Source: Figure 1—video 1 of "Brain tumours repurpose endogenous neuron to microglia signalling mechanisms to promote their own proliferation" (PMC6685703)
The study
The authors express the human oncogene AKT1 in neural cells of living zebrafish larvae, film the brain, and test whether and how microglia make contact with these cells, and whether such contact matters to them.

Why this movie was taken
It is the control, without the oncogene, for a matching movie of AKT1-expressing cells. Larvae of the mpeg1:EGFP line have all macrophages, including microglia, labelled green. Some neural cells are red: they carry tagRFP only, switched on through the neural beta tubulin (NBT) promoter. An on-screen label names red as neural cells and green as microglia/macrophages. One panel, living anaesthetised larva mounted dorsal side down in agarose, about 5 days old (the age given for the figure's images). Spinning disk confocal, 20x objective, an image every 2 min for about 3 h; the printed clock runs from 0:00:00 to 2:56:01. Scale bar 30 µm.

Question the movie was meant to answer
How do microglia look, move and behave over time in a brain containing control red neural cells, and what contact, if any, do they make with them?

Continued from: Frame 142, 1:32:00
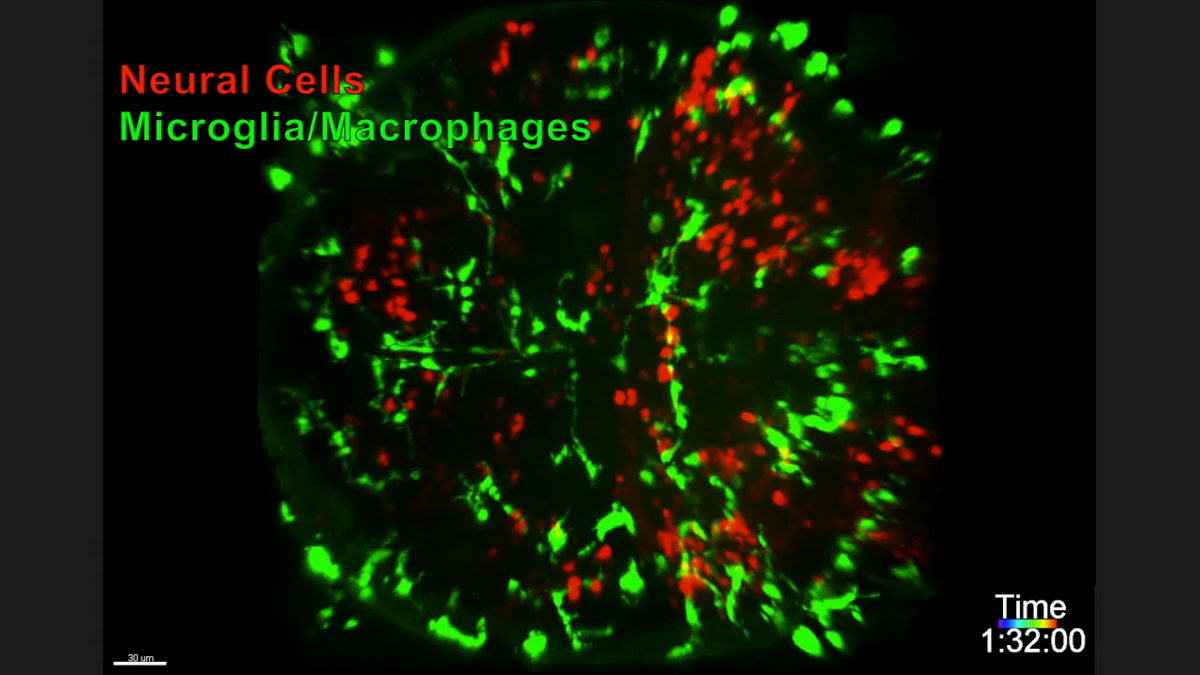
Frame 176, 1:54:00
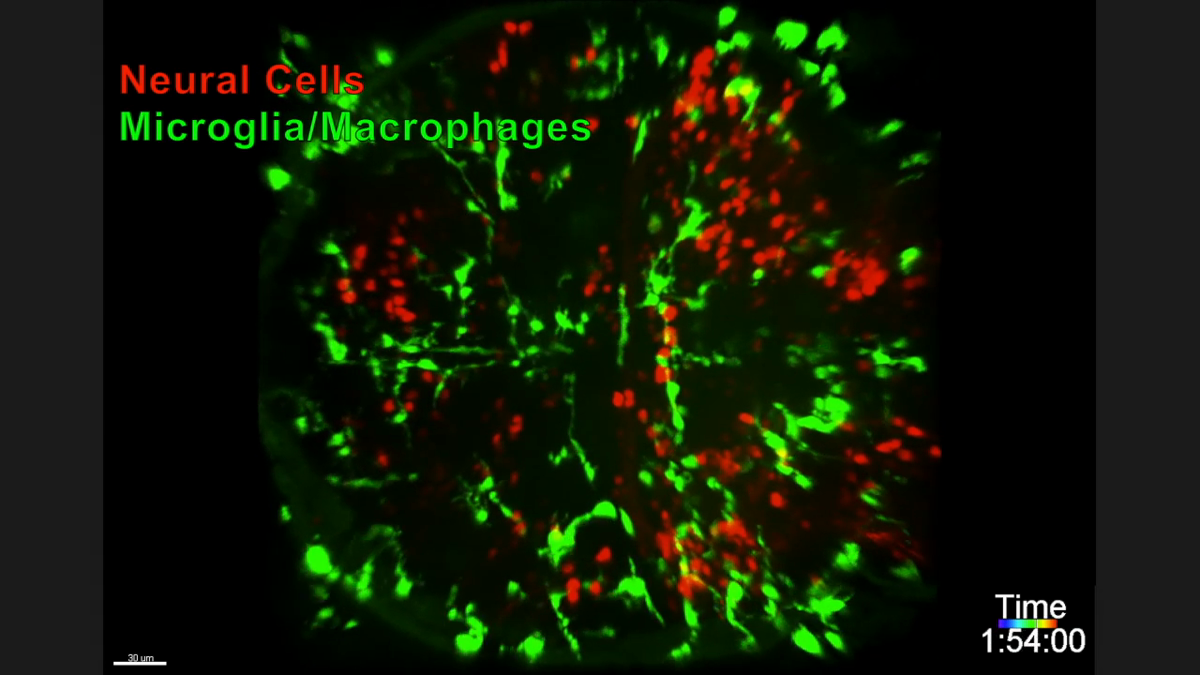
The microglia now reach toward one another as well as past neural cells. In the outer part of the brain half, the arched cell sends a thick arm to its compact neighbour, most quickly between about 1:40 and 1:48. The compact cell keeps its outline of roughly 130 µm² while the arm crosses the gap, so the arm comes from the arched cell. By 1:54 the neighbour has lengthened too, and the pair forms an apparently continuous arch about 45 µm across. Actin-driven protrusion followed by cytoplasmic flow could build the arm, but apparent continuity does not show fusion. The arch passes around several tagRFP cells without displacing them. A small tagRFP spot overlaps the compact cell's tip throughout, so contact with a neural cell or ingested material remains possible there.

At the tagRFP group just off the midline, an EGFP cell lowers a slender process to the edge of a tagRFP cell body from about 1:40 and still holds it there at 1:54, a light touch in this view. The lobed cell's thread also keeps its end on its neural cell. Near the midline, a microglial cell stretches into a slender shape about 40 µm long by 1:54, whereas the long central process fades in its upper part. The EGFP sphere over the dim tagRFP cell persists, and microglia still do not mass around tagRFP cells.

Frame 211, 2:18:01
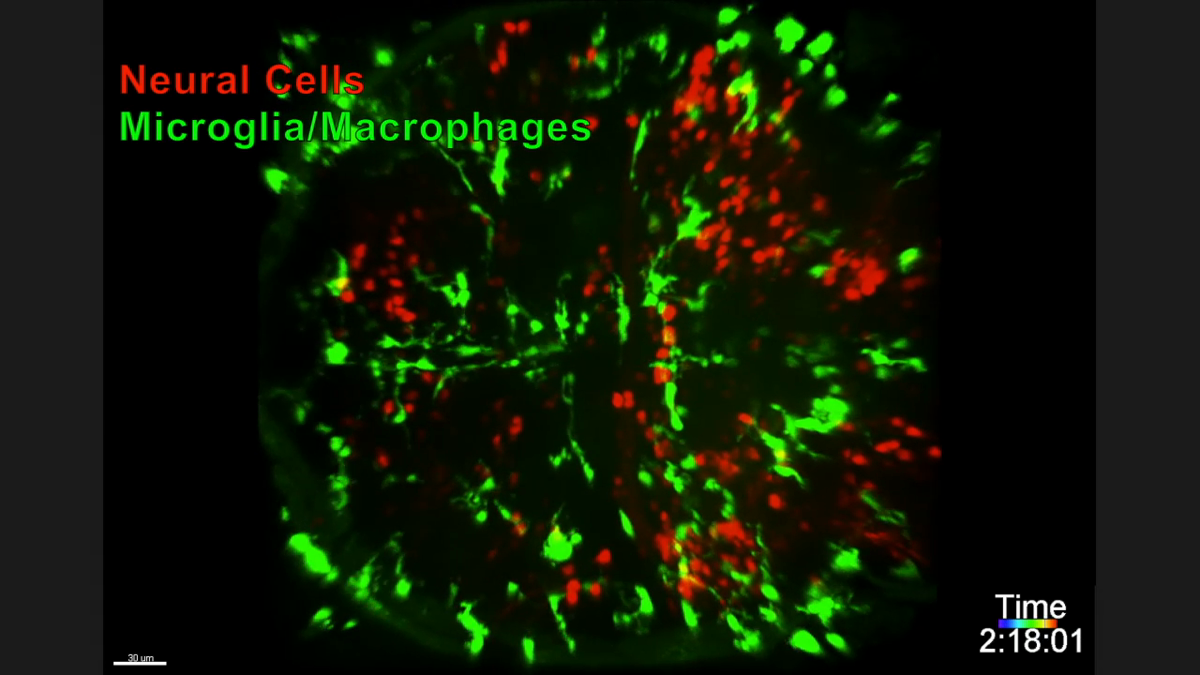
The microglia resolve their longest link into one enlarged cell, and one turns a light touch into a broad overlap with a tagRFP cell. In the outer part of the brain half, the apparent arch breaks by 1:58, leaving a slender EGFP piece at its far end. The thick arm collapses onto the compact cell by about 2:08, and this cell becomes nearly round by 2:14, then regrows short spikes by 2:18. Its outline has grown from about 130 µm² before the link to 230 µm² or more, so the arched neighbour's bulk has probably moved onto or into it. Stacking, fusion and uptake look alike here; in zebrafish larvae, microglia do take up the debris of dying microglia [PMC11524473]. Actomyosin contraction probably powers the recoil. The tagRFP spot stays at the cell's edge, so contact or ingested material remains possible.

At the tagRFP group just off the midline, the slender process already resting on a tagRFP cell widens abruptly at about 2:06, as EGFP-filled cytoplasm spreads over that cell body. The EGFP signal there rises about fourfold within minutes and stays high to 2:18. This could be sustained contact, early engulfment or stacking in depth; nearby neural cells stay put. An elongated EGFP cell beside this group rounds up by 2:06 and stays rounded. Microglia still show no general gathering around neural cells.

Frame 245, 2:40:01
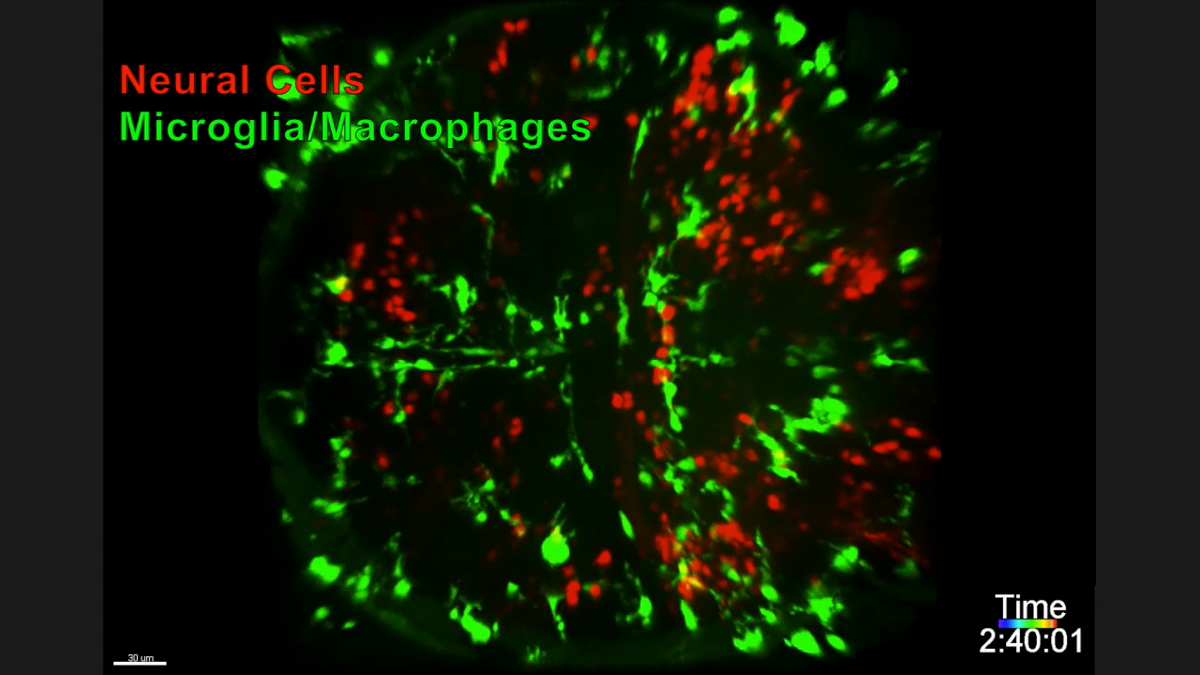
The microglia now settle into longer engagements with tagRFP cells. The compact cell carrying the tagRFP spot loses its short spikes and by about 2:30 is a smooth, nearly spherical body some 17 µm across. The fine processes it has long kept on the side bearing the spot remain, the longest now over 10 µm, and they last to 2:40. The cell is therefore polarised even while round. Cortical contraction probably holds the body compact while actin bundles support the fine processes; whether the spot is outside or ingested remains unresolved.

At the tagRFP group just off the midline, the EGFP cell draws in its extended arm and ends as a compact cap over the tagRFP cell. The broad overlap has now lasted over 30 minutes, making a passing touch less likely and favouring sustained contact or uptake, though stacking in depth could persist equally well. The adjacent neural cells stay put. The lobed cell's beaded thread still ends on its neural cell, where the EGFP overlap is now about twice that at 1:54, so a contact first made near 1:18 strengthens instead of lapsing.

Long processes near the midline largely persist, and microglia still do not gather around neural cells.

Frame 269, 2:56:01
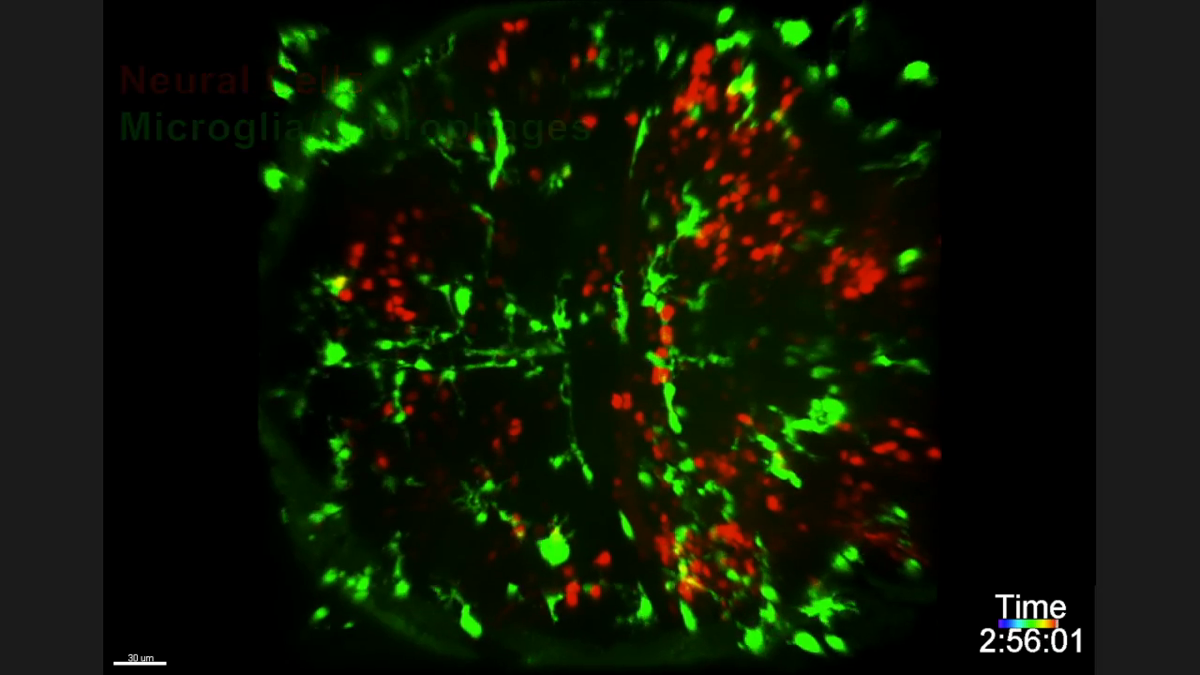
The microglia end the movie still surveying, with several long engagements holding and most remodelling now local. At the tagRFP group just off the midline, the EGFP cap stays over the tagRFP cell, extending that broad overlap to about 50 minutes. The tagRFP signal has not clearly faded and the adjacent neural cells stay put, so stable contact, slow uptake and stacking in depth all remain possible. The compact cell carrying the other tagRFP spot becomes slightly angular but keeps its fine processes on that side, so its polarity persists without the body advancing. The thread of the lobed cell still ends on its neural cell after more than an hour and a half.

At the rim, one EGFP cell moves outward by roughly 15 µm and rounds up, while another goes from compact to star-shaped, probably through new actin-driven protrusions. Long midline processes mostly persist.

Over nearly three hours, these microglia reshape continually and show apparent contacts lasting from minutes to well over an hour, and a few overlaps that span the whole movie. Yet the share of tagRFP cells lying close to EGFP does not rise, so microglia do not gather around control neural cells. This is the baseline for comparison with AKT1-expressing cells.

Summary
Microglia patrol the brain by remodelling their processes, probably through actin-driven protrusion and actomyosin contraction, while tagRFP neural cells barely move. Within four minutes of the start, EGFP cells branched, rounded up and exchanged processes. One long process was gone by 0:12, and by 0:28 others reached past neural cells. From 0:32 an arm ran along two tagRFP cells, leaving one by 0:50 and the other by about 1:04; the same microglial cell then briefly touched a third. At 1:16-1:20 EGFP closed around a dim tagRFP cell and stayed there. An arm grew about 20 µm from 1:16 to 1:18 onto a neural cell; its bulk withdrew by 1:32, but a thin thread kept the contact to the end. In the outer part of one brain half, two cells formed an apparent arch by 1:54; it broke by 1:58 and collapsed into one compact cell of about twice its former size. Near the midline, a slender process rested on a tagRFP cell from about 1:40, then spread over it from 2:06 to 2:56. Rim cells, perhaps outside the brain, also shifted. No general gathering around neural cells developed.

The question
The movie answers this partly. It clearly shows that microglia vary from compact to branched, reshape within minutes, occasionally relocate, and do not accumulate around control neural cells (0:00:00, 0:28:00, 1:18:00, 1:54:00 and 2:56:01): the share of tagRFP cells close to EGFP does not rise. Apparent contacts range from a few minutes (about 1:06-1:12) and about half an hour (0:32-1:04) to about 50 minutes (2:06-2:56) and over an hour and a half (1:18-2:56), and the tagRFP spot on the compact cell is overlapped from first frame to last. An earlier study of similar control larvae reported only occasional, short contacts [PMC5821457], so some of these long overlaps may be stacking or ingested material. Without depth information, true contact, uptake and stacking cannot be separated. The movie has no AKT1 cells, so it cannot show whether AKT1 changes contact or whether contact matters.

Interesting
1. Straight, near-parallel EGFP processes become prominent along the axis between the two brain halves (present by 0:28, longer by 1:54 and 2:56). Microglia may follow vessels, axon tracts or a ventricular surface. Confidence: high for the alignment, low for the cause. Test: film with a vessel or axon marker and a membrane-labelled microglial line.

2. A compact microglial cell carrying a tagRFP spot receives the bulk of an arched neighbour (1:40-2:08) and grows from about 130 to 230 µm² or more, with fine processes kept on the spot side before and after. It could be one microglial cell moving over another, fusing with it or being taken up. Confidence: high for the size change, low for the mechanism. Test: photoconvert single microglia, take high-resolution z-stacks and add a phagosome or death marker.

3. An EGFP ring forms around a dim tagRFP cell present since the first frame (about 1:16), fills to a sphere by 1:20 and lasts to 2:56 with little change in tagRFP. It could be wrapping, uptake without digestion or a round cell at another depth. Confidence: high for the sequence, low for the meaning. Test: z-sections, lysosomal dye and Annexin V for dying neurons.

